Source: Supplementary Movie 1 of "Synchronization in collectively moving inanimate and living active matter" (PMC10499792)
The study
The authors ask how individuals in a moving group adjust their speeds to one another. They film cultured human aortic endothelial cells on adhesive micropatterns, alone or in groups, and compare them with motorized balls. Actin polymerization drives the cells' locomotion.

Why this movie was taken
It is part of the basic description of actin in single cells without neighbours, before groups are studied. Cells express Lifeact-GFP, a reporter of actin, and no drug treatment is mentioned. The text describes single cells confined to cell-sized circular adhesive patterns; whether every clip uses such a pattern is not stated. Imaging is time-lapse fluorescence, with wide-field microscopy given in the methods. The image is false-coloured; purple to orange to yellow-white appears to run from low to high signal. The first and last frames show one cell each and differ in scale and clock format (00:10 hh:mm; 38:52 mm:ss), so the file probably joins separate clips and time is not continuous. Scale bars 50 µm.

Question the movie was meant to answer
How is actin distributed within a single cell, and how, if at all, does this change over time?

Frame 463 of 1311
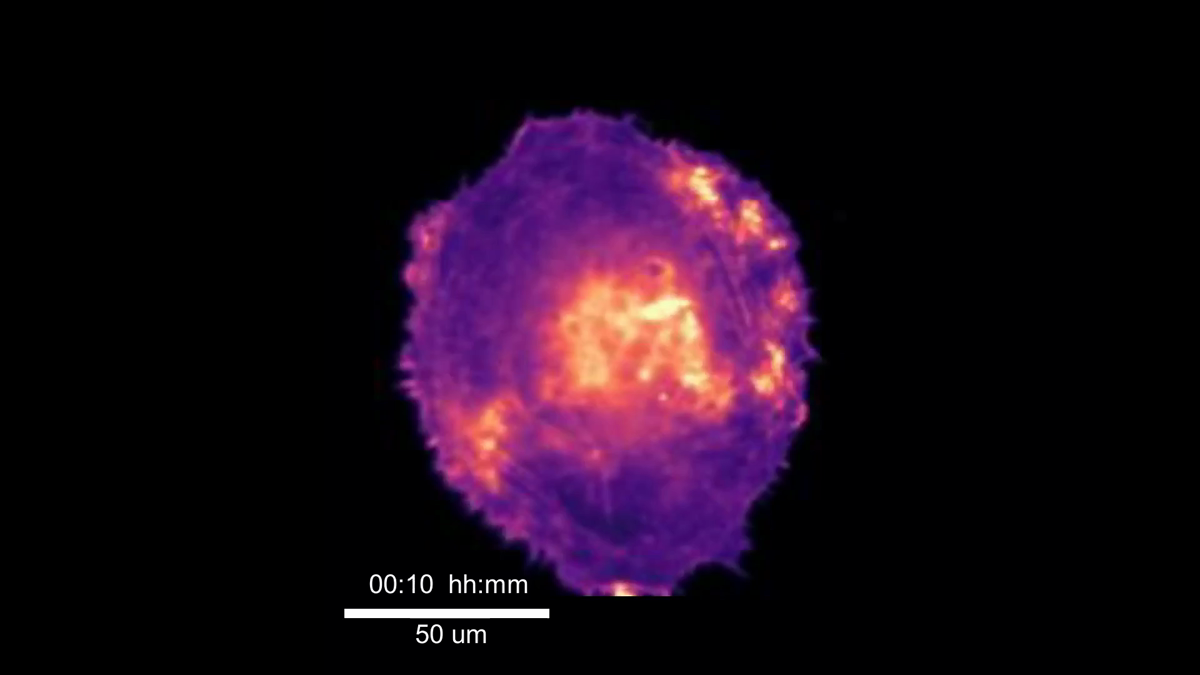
This single human aortic endothelial cell has no neighbours and is well spread, with its actin split between a thick centre and several separate patches near its margin. In such cells, actin polymerizing under the membrane generally pushes the edge outward, while actin-myosin bundles pull on adhesions to the substrate. A moving cell usually concentrates assembly on one side, its front. The movie asks where a lone cell keeps its actin and whether that layout holds or shifts, before neighbours can influence it.

Lifeact-GFP binds filamentous actin but also free monomer, so the strong signal in the middle probably combines real filaments with the extra depth of the cell body, which wide-field imaging sums. The peripheral patches are more telling: a broken row lies just inside one flank, with smaller clusters on the opposite side, so the cell has no single obvious front. They could be ruffles, dense polymerizing networks or podosome-like clusters; one frame cannot separate these, or show whether they move. Fine spikes around much of the edge are probably filopodia or retraction fibres, and only a few faint straight bundles, likely stress fibres, cross the thin cytoplasm. The rounded outline, roughly 100 µm across, would fit a circular adhesive pattern, but the pattern itself is not visible.

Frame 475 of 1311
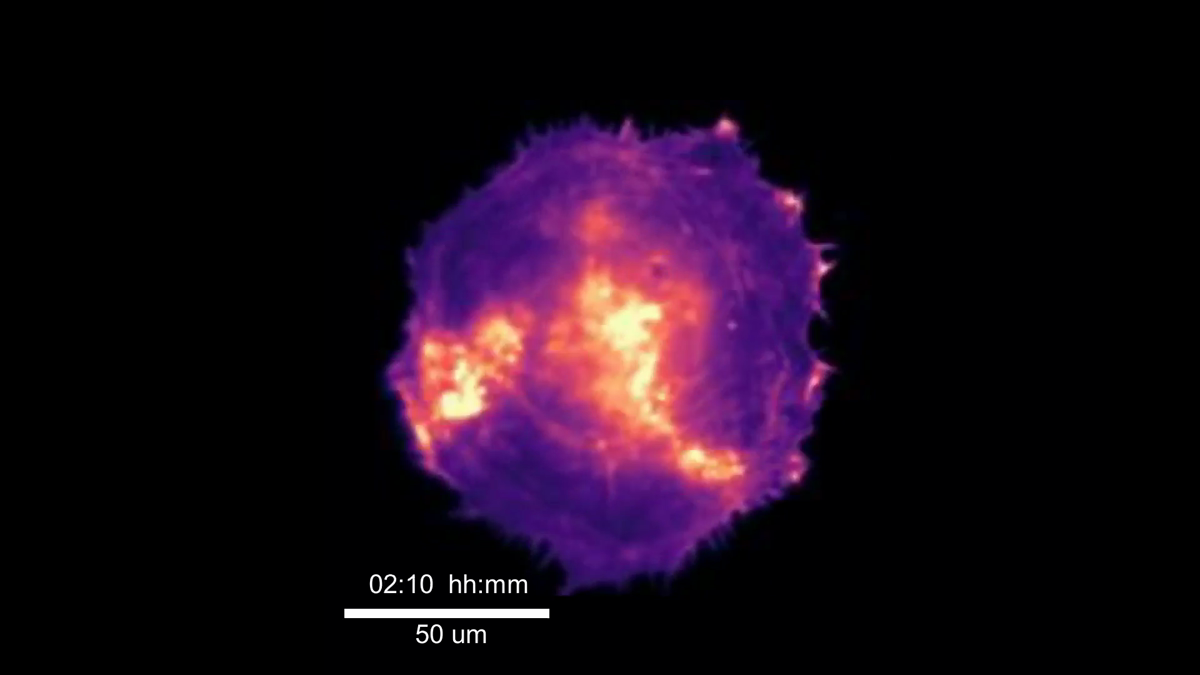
The cell is redistributing its actin from several competing edge sites toward one flank, while staying in place. Over two hours, the patches along one side shift outward to the membrane and shrink to small spots, and the single cluster on the opposite side strengthens, widens into two lobes and shifts along the margin. A small dark spot beside the centre, perhaps a vacuole, barely moves, so this is not the whole cell rotating or migrating.

The patches therefore probably turn over, with filaments assembling in some places and disassembling in others. Competition for shared actin or its activators could favour one site, but these frames cannot test that. The depleted flank now has concave arcs between spiky tips, as expected where tension pulls the edge between adhesions.

The central actin also narrows into an oblique band whose tail reaches toward the margin, which makes a static thick cell body a less complete explanation for that signal.

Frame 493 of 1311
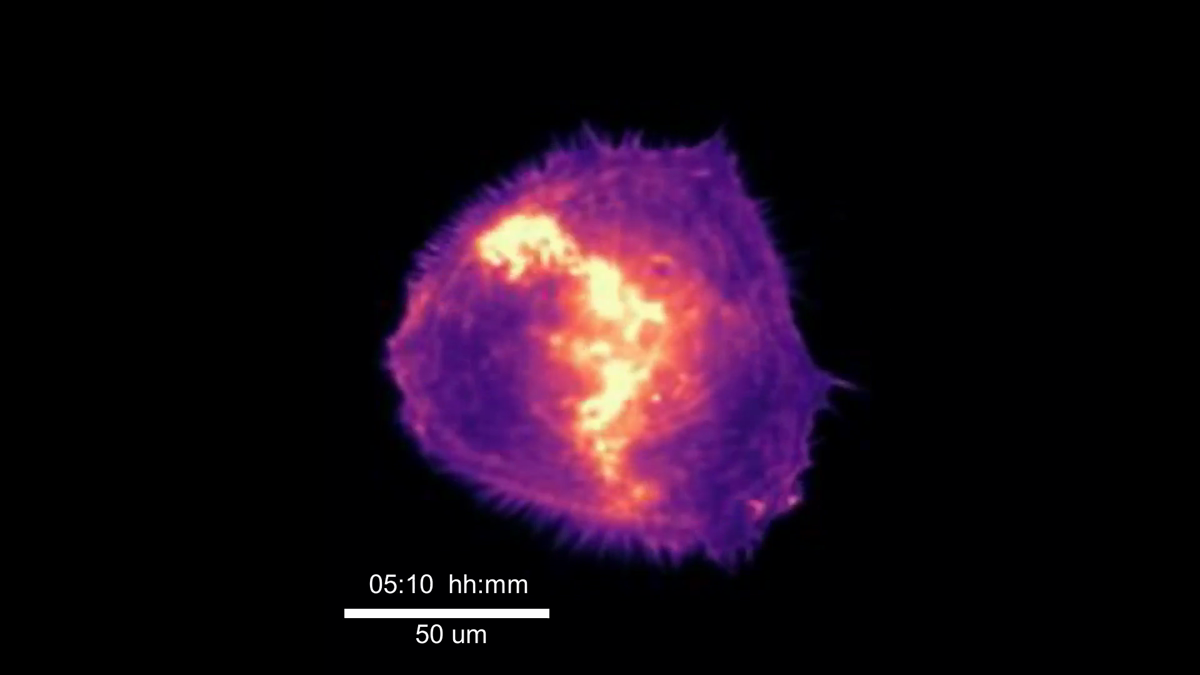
The lone cell does not settle on the flank it seemed to favour: its actin patches keep travelling while the cell stays in place, so my earlier suggestion of one winning site weakens. The strong flank cluster first bridges to the central actin, then opens around an actin-poor hollow. Its rear side dissolves over about two hours while its far side survives as a thin band, which thickens by 05:10 into a dense patch joined to an elongated central ridge. The same cluster has therefore moved some 35 µm along the margin in three hours, rather than dying and being replaced. Meanwhile, the tail of the central actin separates, reaches the opposite margin, condenses there and fades, like the earlier edge patches.

Travel with gain on one side and loss on the other fits actin waves, with assembly ahead and disassembly behind, though myosin-driven transport of filaments could contribute. The patch-depleted side loses its scalloped outline and draws in to a smooth concave edge anchored at spiky corners, probably as contraction exceeds protrusion. Actin at the margin therefore does not ensure lasting advance there.

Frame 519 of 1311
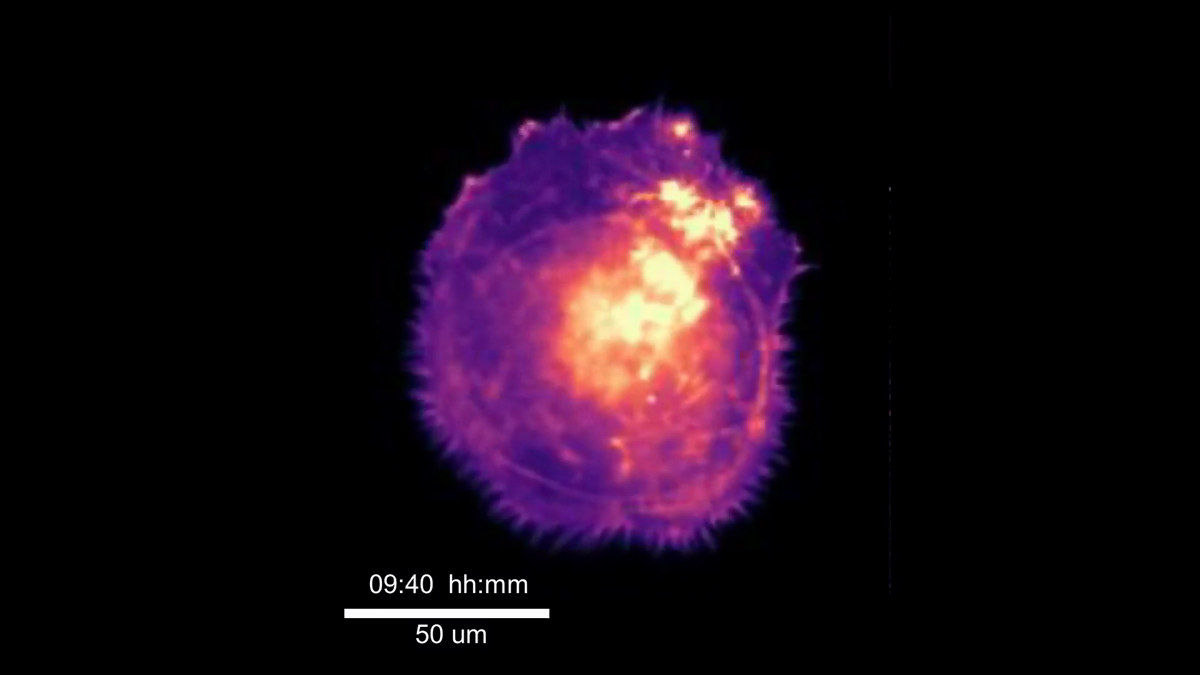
The cell now sends its actin patches around the margin as well as outward, which strengthens the travelling-wave reading. The central ridge splits within about 90 minutes: its inner part disassembles to a small remnant, leaving one patch at each end. Over the next hours both patches circle in the same rotational sense. The smaller fades by 08:40, while the larger covers roughly 40 µm in 3.5 hours. A third, weaker cluster appears near the concave flank at 06:10 and travels the opposite way, so direction is not imposed by the whole cell. It meets the large patch head-on at about 08:10 and the two fuse; the joined mass then spreads inward to the central actin by 09:10. The central remnant and nearby vacuole barely move, so this is not the whole cell rotating. Probably filaments assemble at each patch's leading side and disassemble behind.

The concave flank looks rounder by 07:10 mainly because its spiky corners withdraw; its middle draws in a further few micrometres. It advances again only from about 07:40, as the two clusters converge there, so here edge recovery does accompany dense actin. Behind the large patch, the margin becomes scalloped again and curved bundles show inside it, suggesting contractile arcs. By 09:40 the patch has begun to fragment beside the dense central actin.

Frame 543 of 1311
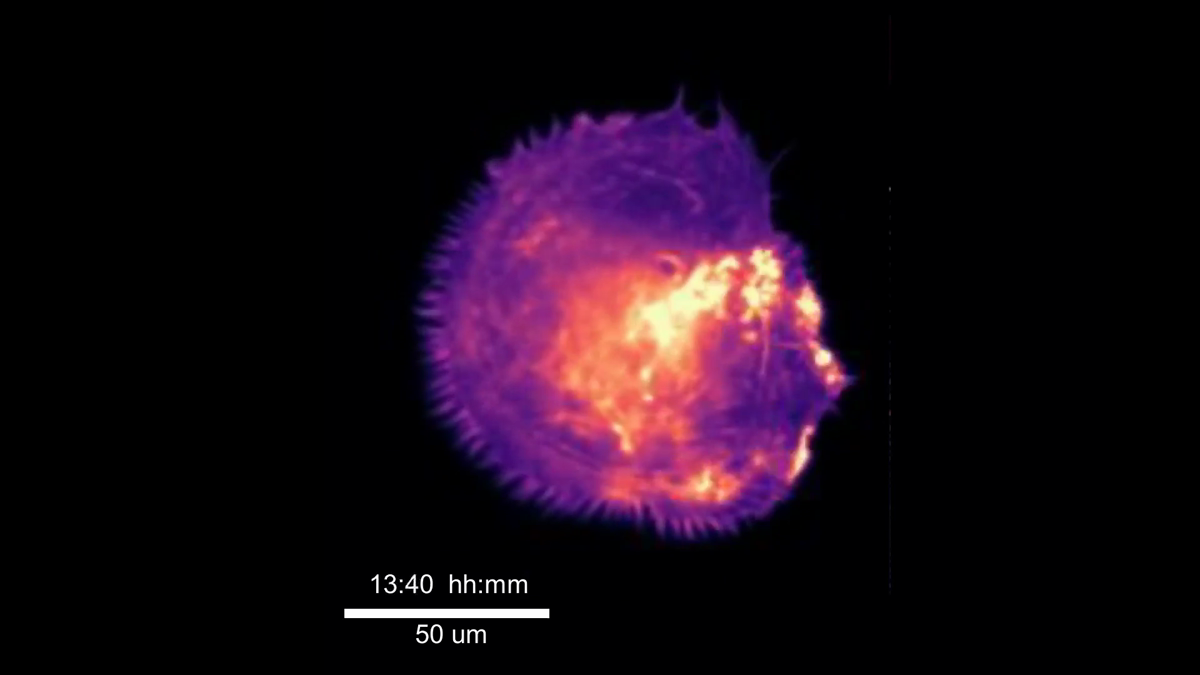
The cell starts a new actin wave on a flank that had only scattered actin and curved bundles, and it spreads both ways around the margin, so the circling described earlier is not a fixed handedness. The old patch splits: its outer part shrinks to edge spots, while the larger part moves inward, meets the central actin and fades by 12:40. Meanwhile, streaks beside the centre at 10:40 grow within an hour into a dense cluster, and the inner curved bundle is no longer distinct there.

From 12:10, one front reaches the margin and sweeps toward the previously occupied flank; another appears and travels the opposite way. The actin-poor gap between them fits assembly at both fronts with disassembly and temporary inhibition behind, although separate origins are possible.

The margin there advances roughly 15 µm to a point, so here dense actin accompanies real protrusion. The flank just vacated draws in straight, probably under tension, while the far side keeps its spikes and stays quiet.

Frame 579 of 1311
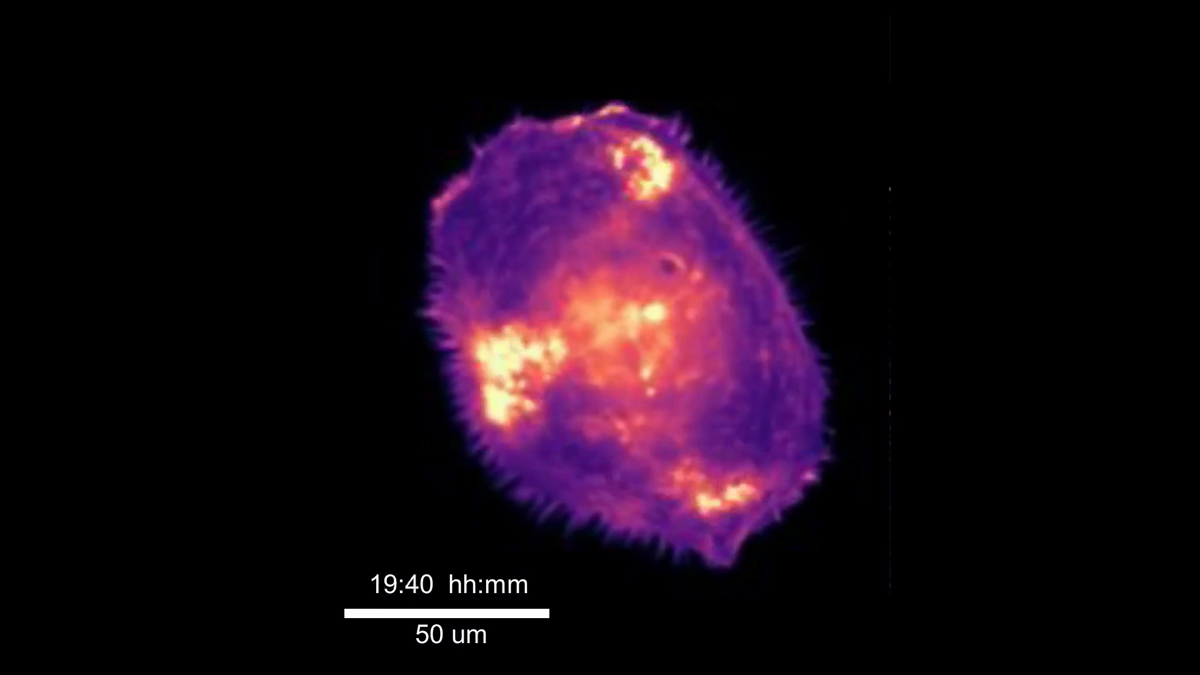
The cell now sustains three actin waves that circle in the same rotational sense at about 10 µm/h, suggesting that internal assembly and inhibition kinetics set their pace. The inward limb of the old flank patch breaks into specks by 14:40. The opposite patch strengthens, joins the central actin and sweeps around the margin. A second begins on the quiet far side by 16:40, briefly appears as two clusters, and one circles onward while the other fades. A third branches from the central actin, becomes a rosette by 17:40, then turns along the edge. The vacuole again stays put.

The rosettes of fine dots make podosome-like clusters, with new dots added ahead and old ones lost behind, more plausible than smooth ruffles; an adhesion or matrix-degradation marker would be needed. Such turnover could explain a pace far below the micrometres per minute of many other actin waves.

The upper flank's corner carries edge actin until 16:40, then retracts about 10 µm by 18:40, leaving a straighter, bundle-lined edge, probably under tension.

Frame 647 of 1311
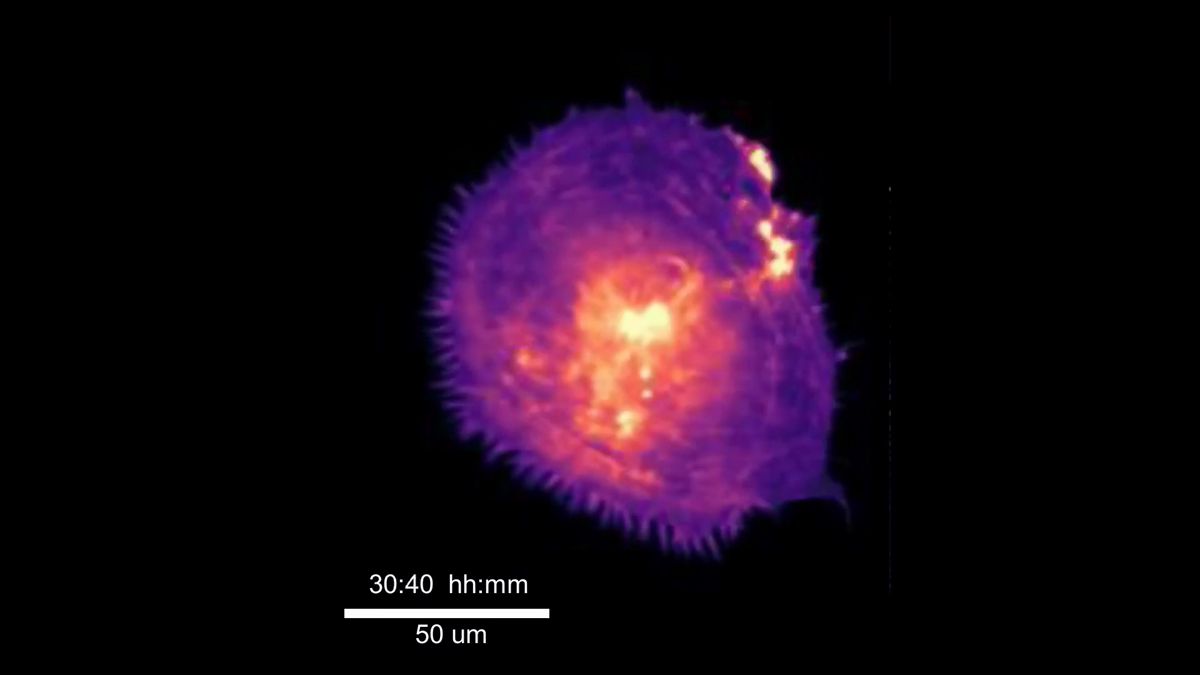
The cell keeps its waves circling in the same rotational sense at about 10-13 µm/h, but does not sustain three, so my earlier wording was too strong. The lower wave splits by 21:10 and is nearly gone by 23:10. The upper wave sweeps down the opposite flank, then breaks into edge spots by 27:10. The wave that had joined the central actin, and stood on the far flank at 19:40, is the durable one: it travels some 140° round the margin and by 29:10 forms a dotted rosette where the upper wave had been eight hours earlier. That region had therefore regained its capacity for dense assembly, consistent with temporary inhibition behind a wave.

The straight, bundle-lined flank bows outward as the upper wave passes, suggesting local protrusion or relaxed tension. Dense actin does not guarantee advance, however: by 30:40 the last large wave has fragmented at a notched margin with dark gaps inside it, perhaps where adhesion or the thin cytoplasm failed. The vacuole and central actin persist, so these waves reorganize the periphery while the cell stays in place.

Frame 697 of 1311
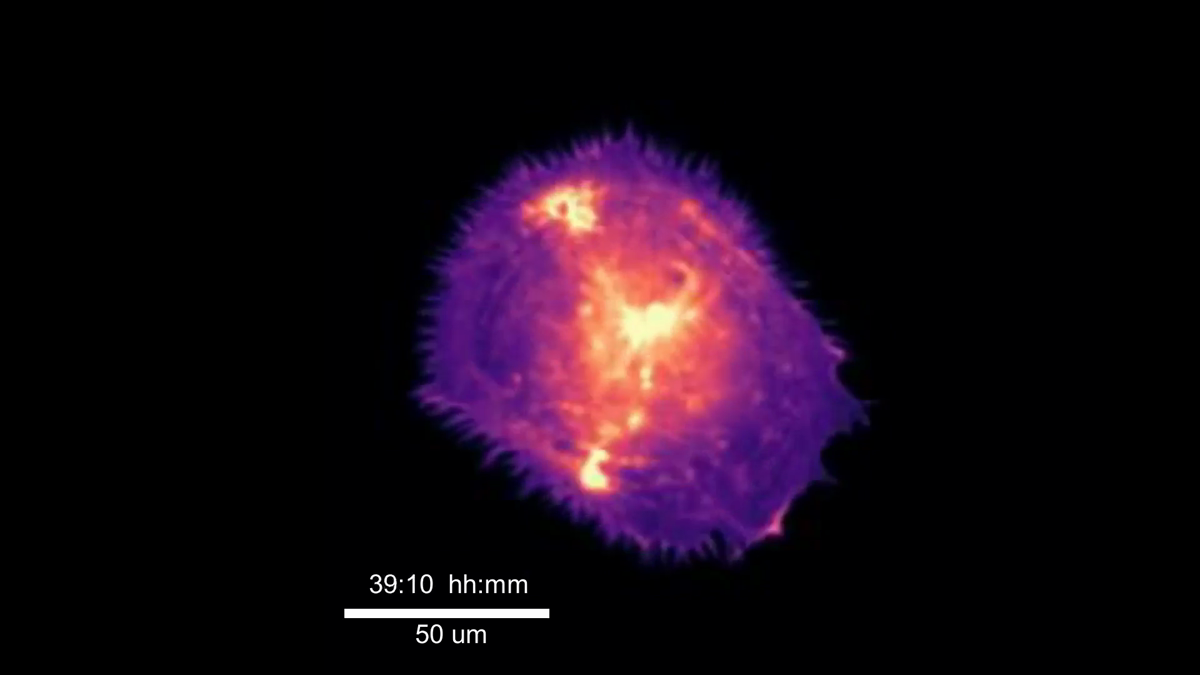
The cell re-establishes two actin waves, so I was wrong to treat the fragmentation as that wave's end: its inner remnant regrows into a dense band by 33:40, while the edge spots die away. The regrown wave rounds the lower margin, and a second travels up the other flank to the top, both in the same rotational sense as before at about 10-13 µm/h. A local remnant thus probably suffices to reseed self-sustaining assembly.

The second wave arises where scattered specks lay beside the centre. At 33:40 it is an inner bar with outer clusters; by 35:10 the bar has dissolved and a marginal cluster remains, perhaps the surviving side of an expanding ring.

Behind both waves the cytoplasm is actin-poor with curved bundles, fitting temporary inhibition of dense assembly. The notch fills by 32:10, but after the wave passes, that side becomes concave between spiky corners, then straightens above a protruding lower corner, probably under tension. By 39:10 the lower wave has shrunk to a small patch.

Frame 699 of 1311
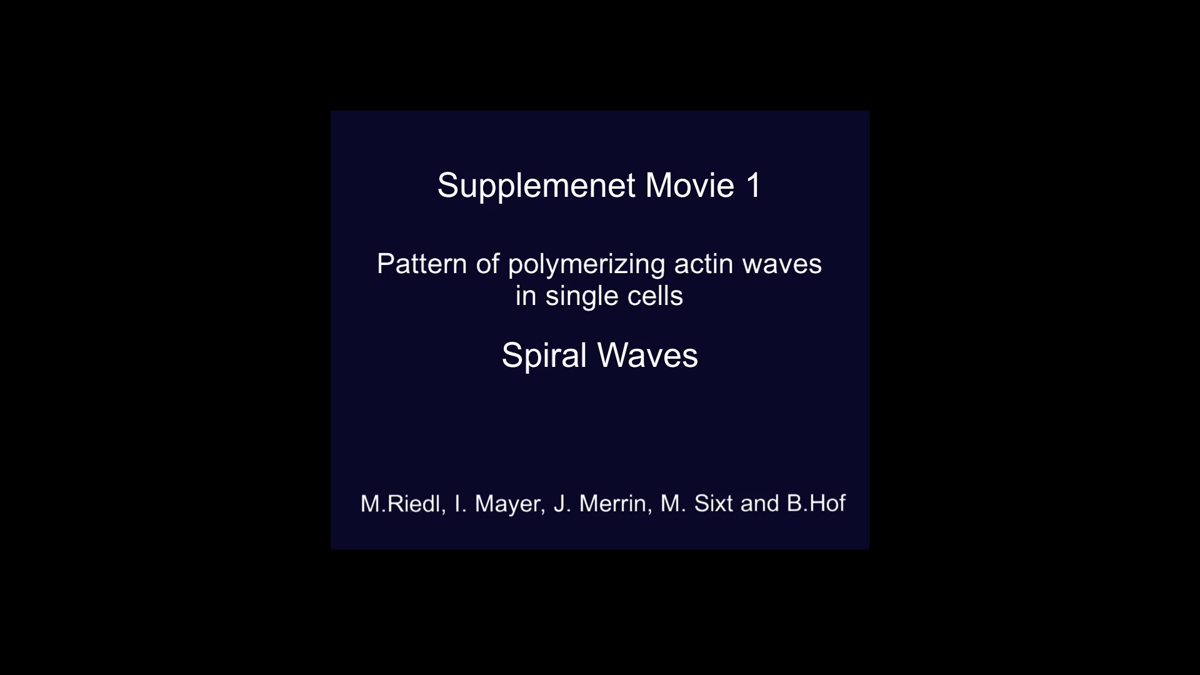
The first cell's record ends here with its waves still running: at 39:10 it had dense clusters at opposite ends and a persistent central mass, so it never settled on one front. A title card now introduces a new clip, so nothing after it continues that cell's timeline. The authors call the pattern "polymerizing actin waves", which agrees with the travelling-wave reading but is their interpretation, not new evidence for polymerization over myosin-driven transport.

The card names the next clip "Spiral Waves". In other excitable systems, a spiral forms when a wave has a free end: the end curls around a core and keeps re-entering territory that has recovered, so it can sustain itself without a pacemaker. If these cells do this, one arm should rotate repeatedly about an inner pivot, with an actin-poor zone behind it, while the cell body stays put.

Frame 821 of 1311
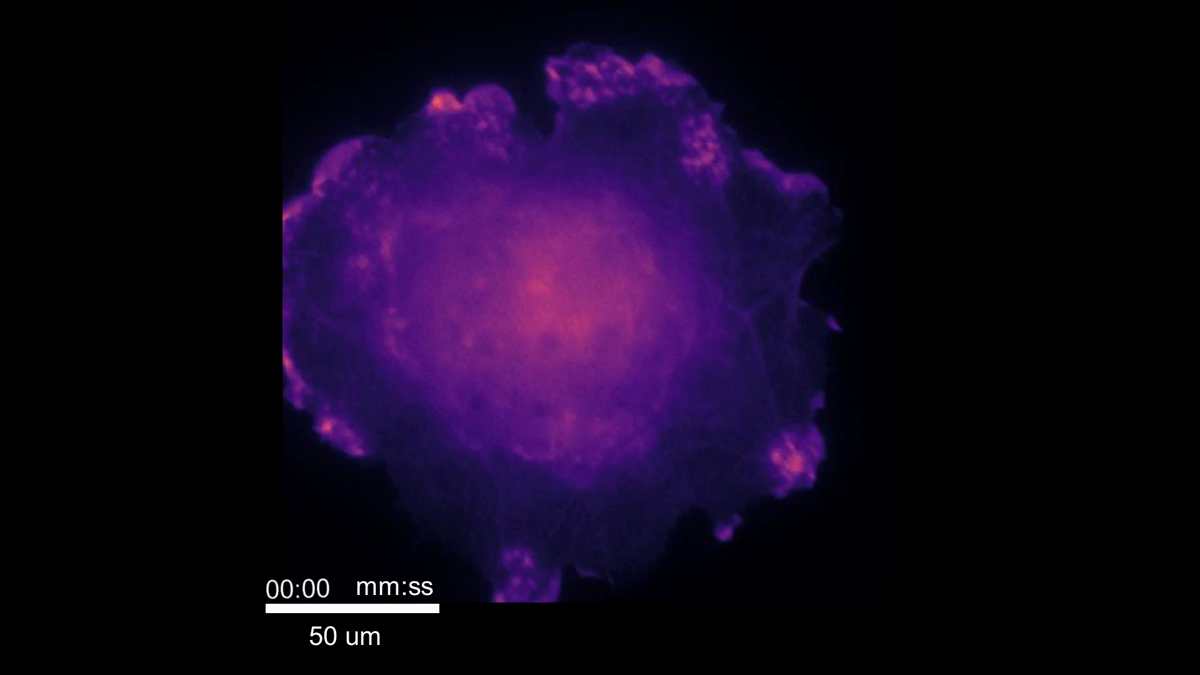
This new lone cell also distributes its actin among many competing margin sites rather than one front, but at the clip's first time point it shows no clear spiral arm. It is larger than the first, roughly 160 µm across and cropped at two sides. Separate marginal lobes carry dense actin, divided by a deep notch at the top and by actin-poor stretches where the edge is concave or ragged, probably less protrusive or retracting.

The lobes hold two textures: mesh-like or dotted clusters, resembling the first cell's rosettes, and smoother rims that could be ruffles. The central signal is diffuse, so much of it is probably thick cell body and free reporter. Short dotted arcs along its left and lower borders might be pieces of an inner wave.

The clock now reads minutes and seconds. At the first cell's 10-13 µm/h, a front would need a whole hour to cover 10-13 µm, so a rotation completed within minutes would require much faster assembly dynamics.

